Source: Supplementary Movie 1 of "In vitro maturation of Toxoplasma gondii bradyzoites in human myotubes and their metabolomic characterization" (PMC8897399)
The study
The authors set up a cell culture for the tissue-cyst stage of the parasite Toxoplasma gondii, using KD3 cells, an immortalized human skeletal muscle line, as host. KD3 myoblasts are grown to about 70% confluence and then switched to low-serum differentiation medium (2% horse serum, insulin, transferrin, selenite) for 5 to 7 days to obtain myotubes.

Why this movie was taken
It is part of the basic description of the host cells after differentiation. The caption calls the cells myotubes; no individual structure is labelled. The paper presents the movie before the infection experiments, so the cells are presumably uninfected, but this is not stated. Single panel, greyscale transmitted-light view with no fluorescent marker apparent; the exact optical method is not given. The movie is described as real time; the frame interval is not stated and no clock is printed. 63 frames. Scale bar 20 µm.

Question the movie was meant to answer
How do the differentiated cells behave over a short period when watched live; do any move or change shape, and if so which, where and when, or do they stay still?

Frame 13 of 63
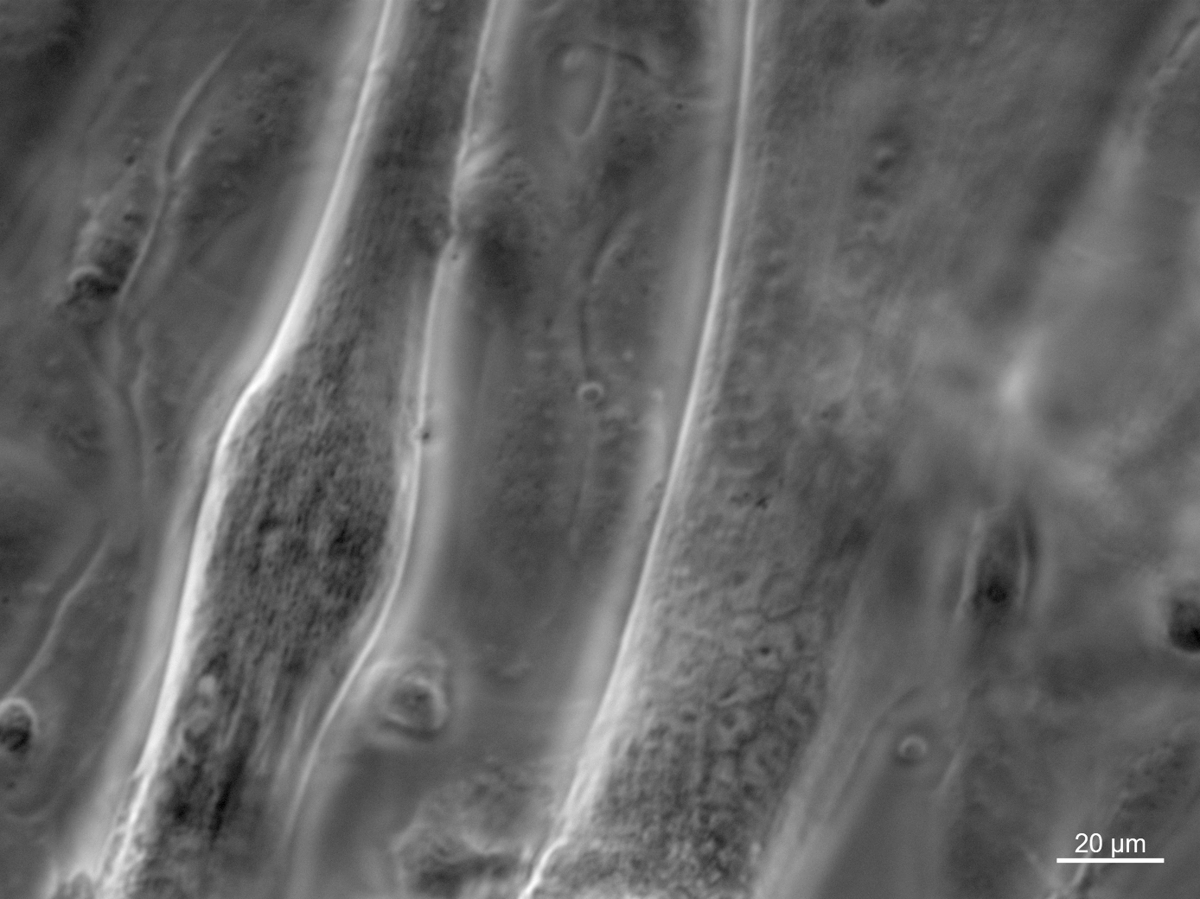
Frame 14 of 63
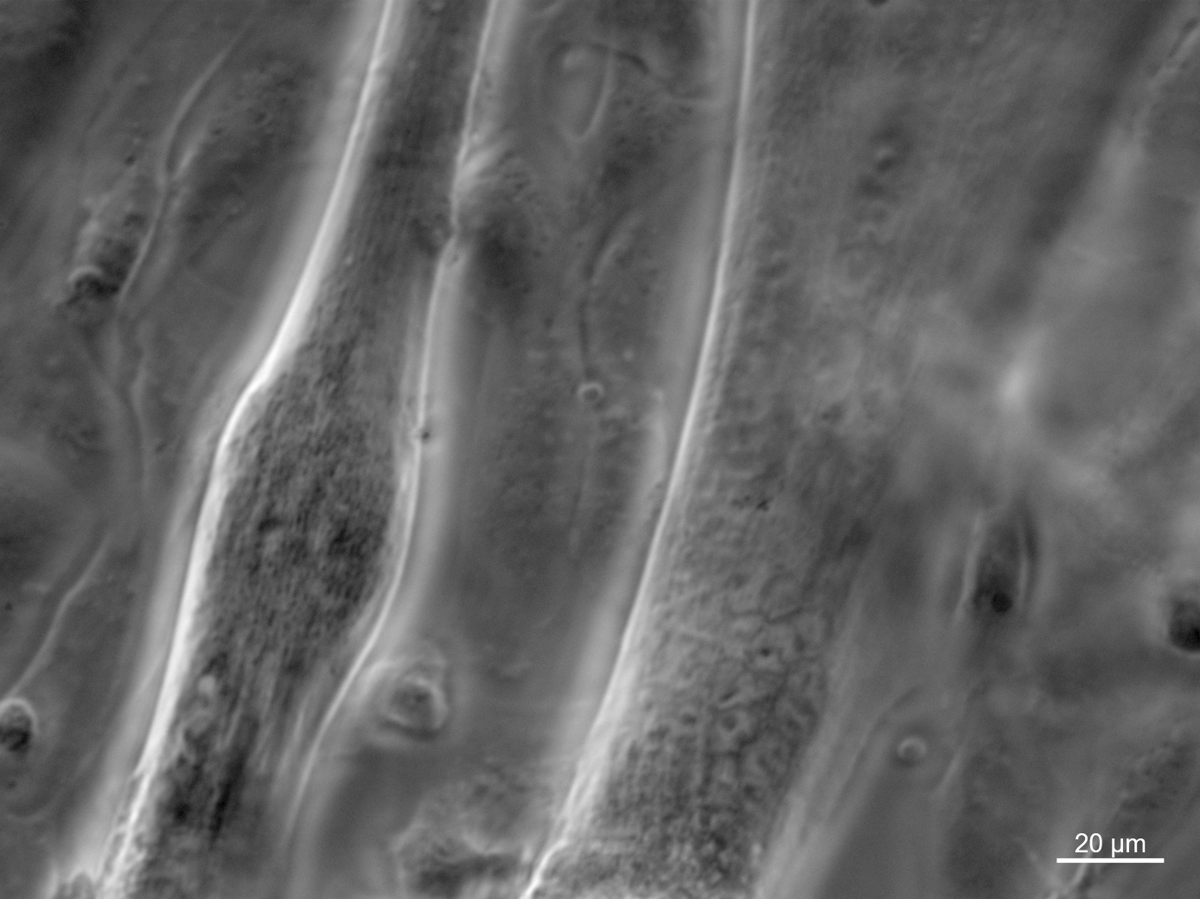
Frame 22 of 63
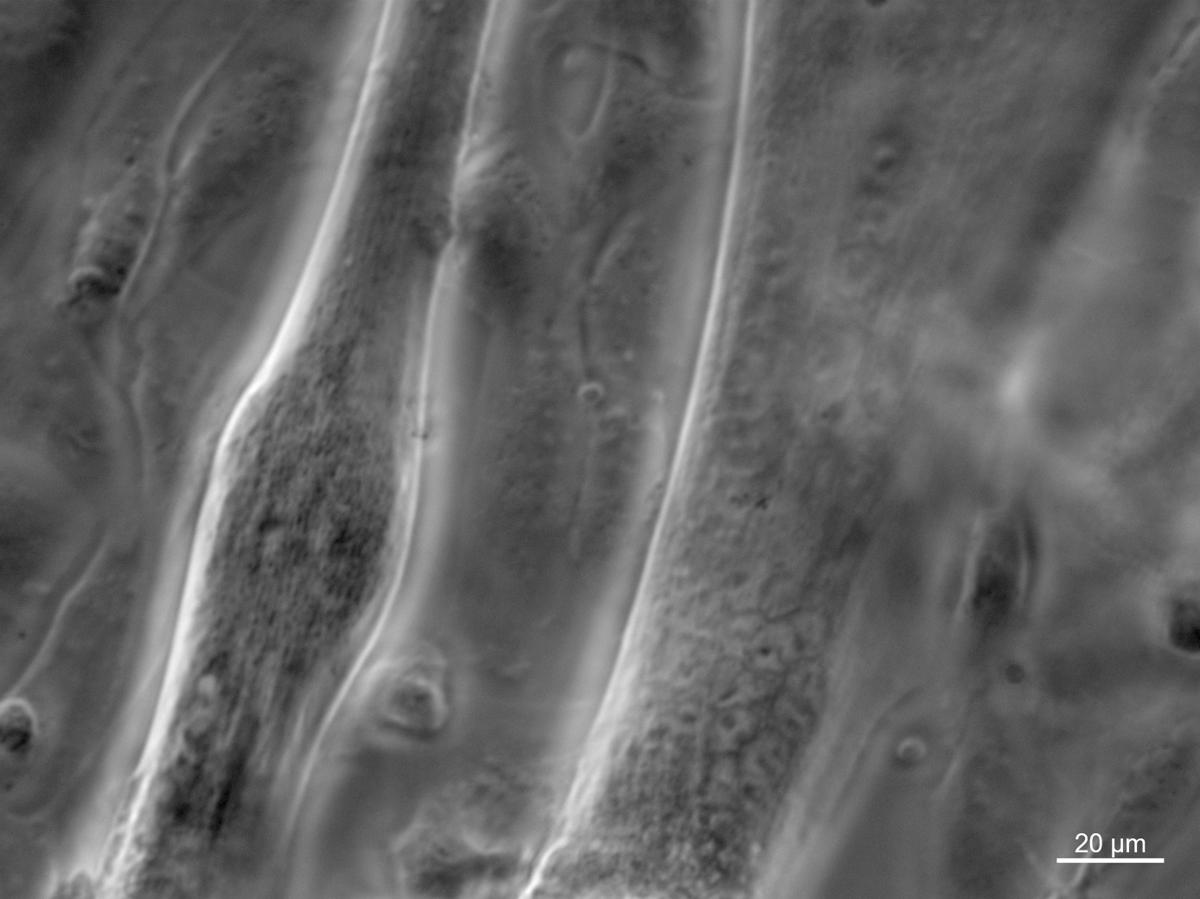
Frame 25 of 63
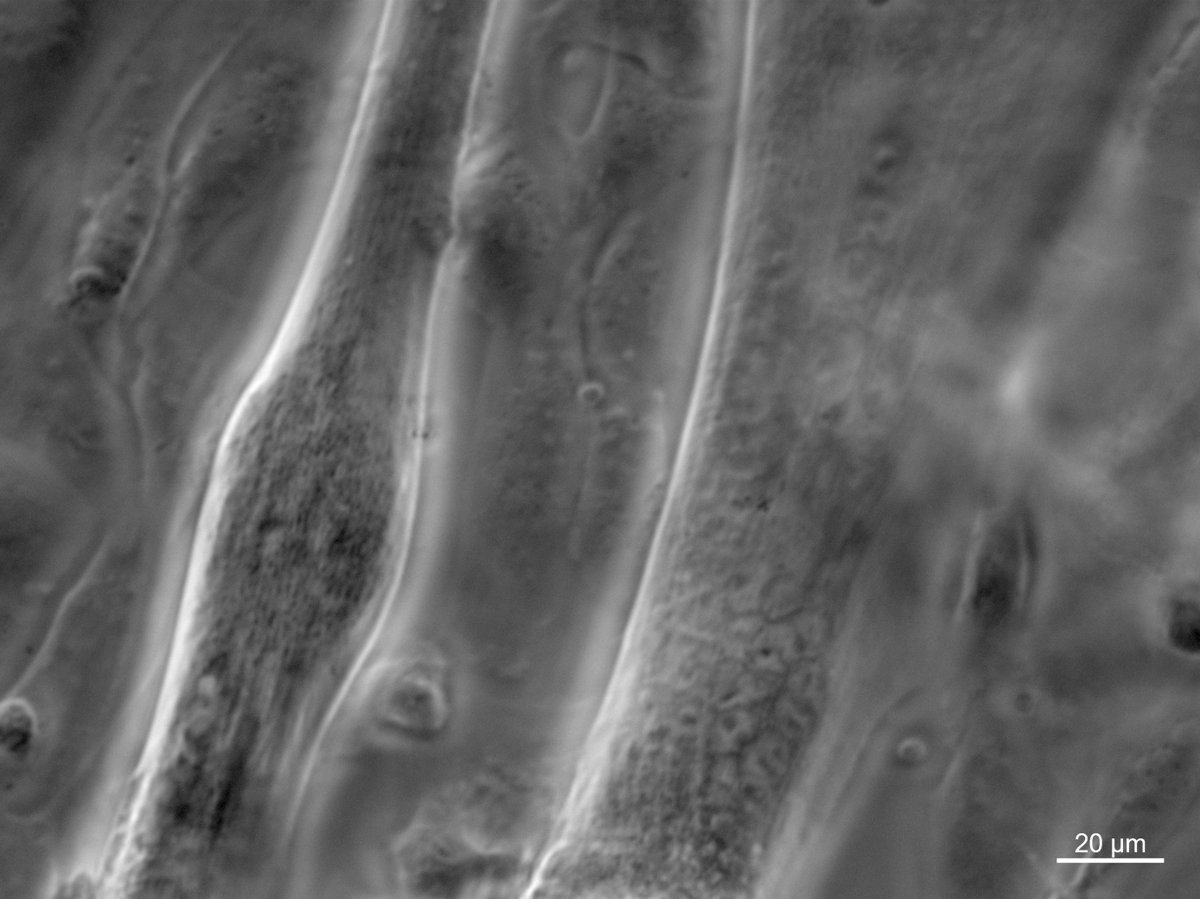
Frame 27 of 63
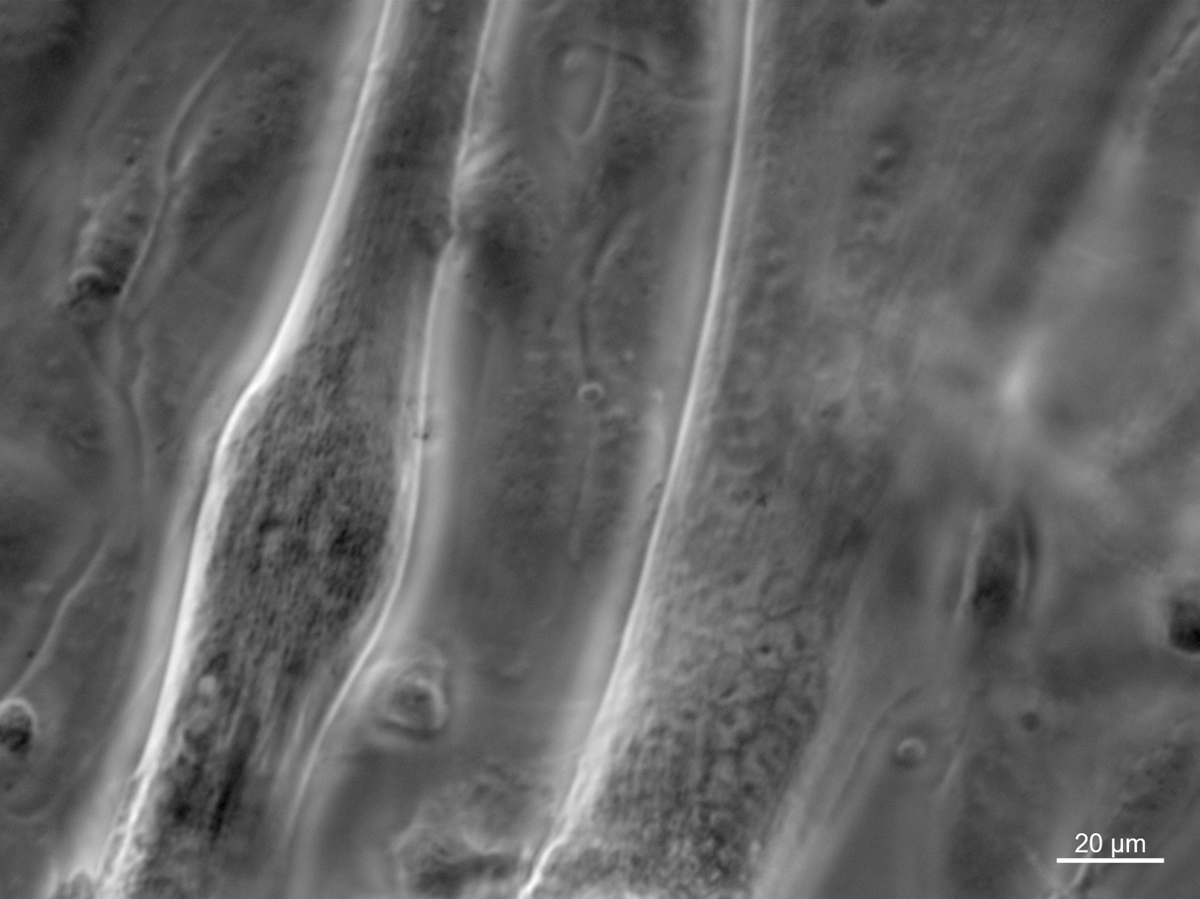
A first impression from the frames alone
The two myotubes share twitch strength as well as timing. Seen: both cells move in the same frame at every clear event, and their sizes rise and fall together. By the note measurements, the left cell's shoulder moves about 0.2, 0.6, 0.9, 0.3 and 0.15 µm when the right cell's specks move about 0.5, 1.2, 1.8, 0.6 and 0.4 µm (events at frames 13, 27, 44, 47 and 51). Known: skeletal muscle action potentials are largely all-or-none, so electrical synchrony alone would not obviously make twitch strength vary several-fold in parallel in two cells. Inference: the cells may be branches of one syncytium with a shared calcium signal, may share a variable number of closely spaced spikes per event, or one may drag the other through a join outside the field. The left swelling widening at frame 44 argues against pure dragging, but does not exclude it.

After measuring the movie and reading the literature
Neighbouring muscle tubes twitch with matching strength
In two filmed fields of cultured human muscle, a pair of neighbouring muscle tubes twitched in the same frame in all 23 scored events, and stronger twitches in one went with stronger twitches in the other; why they do so is untested.

What cannot be settled comes first: these movies carry no calcium, voltage, cutting or frame-interval information, and no uncoupled tube pair for comparison. The observation is firm; its cause is inferred.

Muscle tubes grown without nerves often twitch by themselves, and the source shows the movie only for that. The first reader claimed that two thick tubes share twitch strength as well as timing. Tracking confirms this in 11 of 11 scored events, not just the five listed. The right tube's interior shifts 0.2-1.9 µm and the left swelling widens 0.03-0.44 µm; event sizes correlate at r=0.98. Using onset jumps, with no drift fit, gives 0.987 (bootstrap 0.91-1.00), and the seven smaller events alone give 0.90. Still cells do not follow. Two places within the right tube agree at 0.98-0.99, hardly better than left with right. Supplementary Movie 2 repeats it in 12 of 12 events, r=0.98-0.99, or 0.89-0.94 for the nine smaller.

Limits: the size ratio varies (0.13-0.26), and among five near-equal small events the match is loose (0.47-0.88, where a still cell reached 0.83 by chance). The matching is therefore between weak, middling and strong events. One field per movie, two pairs in all; I claim nothing wider.

Slow filming of identical twitches cannot be the whole story: the largest event leaves a tail of about 2 px for two frames, whereas small isolated ones fall below 0.5 px in one.

Dragging is the serious rival, now about 20%. Tissue beside the lower right tube moves with events, up to about 2 px, and in Movie 2 a strip between tubes co-moves at r=0.97. Against it, in Movie 1 that motion fades before the left tube, and the left tube shortens and widens in 11 of 11 events. Compression from an anchorage outside the field is not excluded.

The best explanation, about 75%, is one excitable unit, branched or coupled, driven by bursts with a varying number of spikes. All-or-none spikes pose no paradox because close spikes sum (established knowledge). Rat myotubes fire concomitant bursts and were proposed to be coupled or branched (the nearest paper); mouse networks synchronise over a chip. Fig. 1A shows branching tubes.

The source reports spontaneous contraction only; text passages, Fig. 1 and the four supplementary documents contain no analysis of synchrony or strength that I could find. What is left as new is the event-by-event match of contraction size between neighbouring human tubes: a new case of a known kind, of modest interest.

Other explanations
(1) Mechanical dragging or shared anchorage outside the field, about 20% (raised from 15%). FOR: passive coupling gives proportional sizes; all signals are displacement; tissue beside the lower right tube moves up to about 2 px and a Movie 2 strip co-moves at r=0.97. AGAINST: that motion fades before the left tube in Movie 1; most upper and middle patches between the tubes show no event motion (those bordering the right tube do); the left tube shortens and widens in 11 of 11 events. Passive end-compression is not excluded.
(2) Identical twitches sampled at different phases, about 3% as sole cause. FOR: frame interval unknown. AGAINST: after the 10.3 px event at 44 the right tube is still at 2.26 and 1.73 px, whereas isolated 3.2-3.7 px events fall to 0.07-0.43 px in one frame with nothing before them. It may still distort sizes.
(3) Stage shake, focus or brightness, <1%: still cells do not follow.
(4) External or medium-borne common stimulus, about 2%: the paper says spontaneous and intervals are irregular; not testable.

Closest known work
PMC5095645 (opened, passages), nearest: cultured rat myotubes give concomitant spontaneous bursts, attributed to electrical coupling by incomplete fusion or to branching, with spread currents altering spike amplitude. Same: shared nerve-free activity and a mechanism for variable strength. Left as new: contraction sizes compared event by event between two neighbouring tubes, in human KD3 cells, in 2 fields.
PMC6190753 (opened, passages): mouse myotubes synchronise over a whole electrode array. Differs: electrical, no contraction size.
PMC7712960 (opened, passages): human iPSC myotubes contract synchronously, but to imposed stimulation; contraction trace from one fibre.
PMC10777055 (keyword search): KD3 protocol follow-up, no match for twitch or contract.
PMC5021327 (abstract only): unfused tetanus as sum of unequal twitches, background.

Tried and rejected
Template matching locked to whole pixels and one-step flow understated large shifts; replaced. Drift fit through hand-picked frames checked by fit-free onset jumps: same result. Left-right lag: left builds more slowly in 21-23 and 27-28, but so does the top of the right tube. Identical twitches at random phase rejected as sole cause. My earlier statement that tissue between the tubes in Movie 1 is still was too broad: upper and middle patches away from the right tube are, lower ones beside it are not. Injected-shift test checks the tracker only. Searches for matched twitch strength found synchrony only.

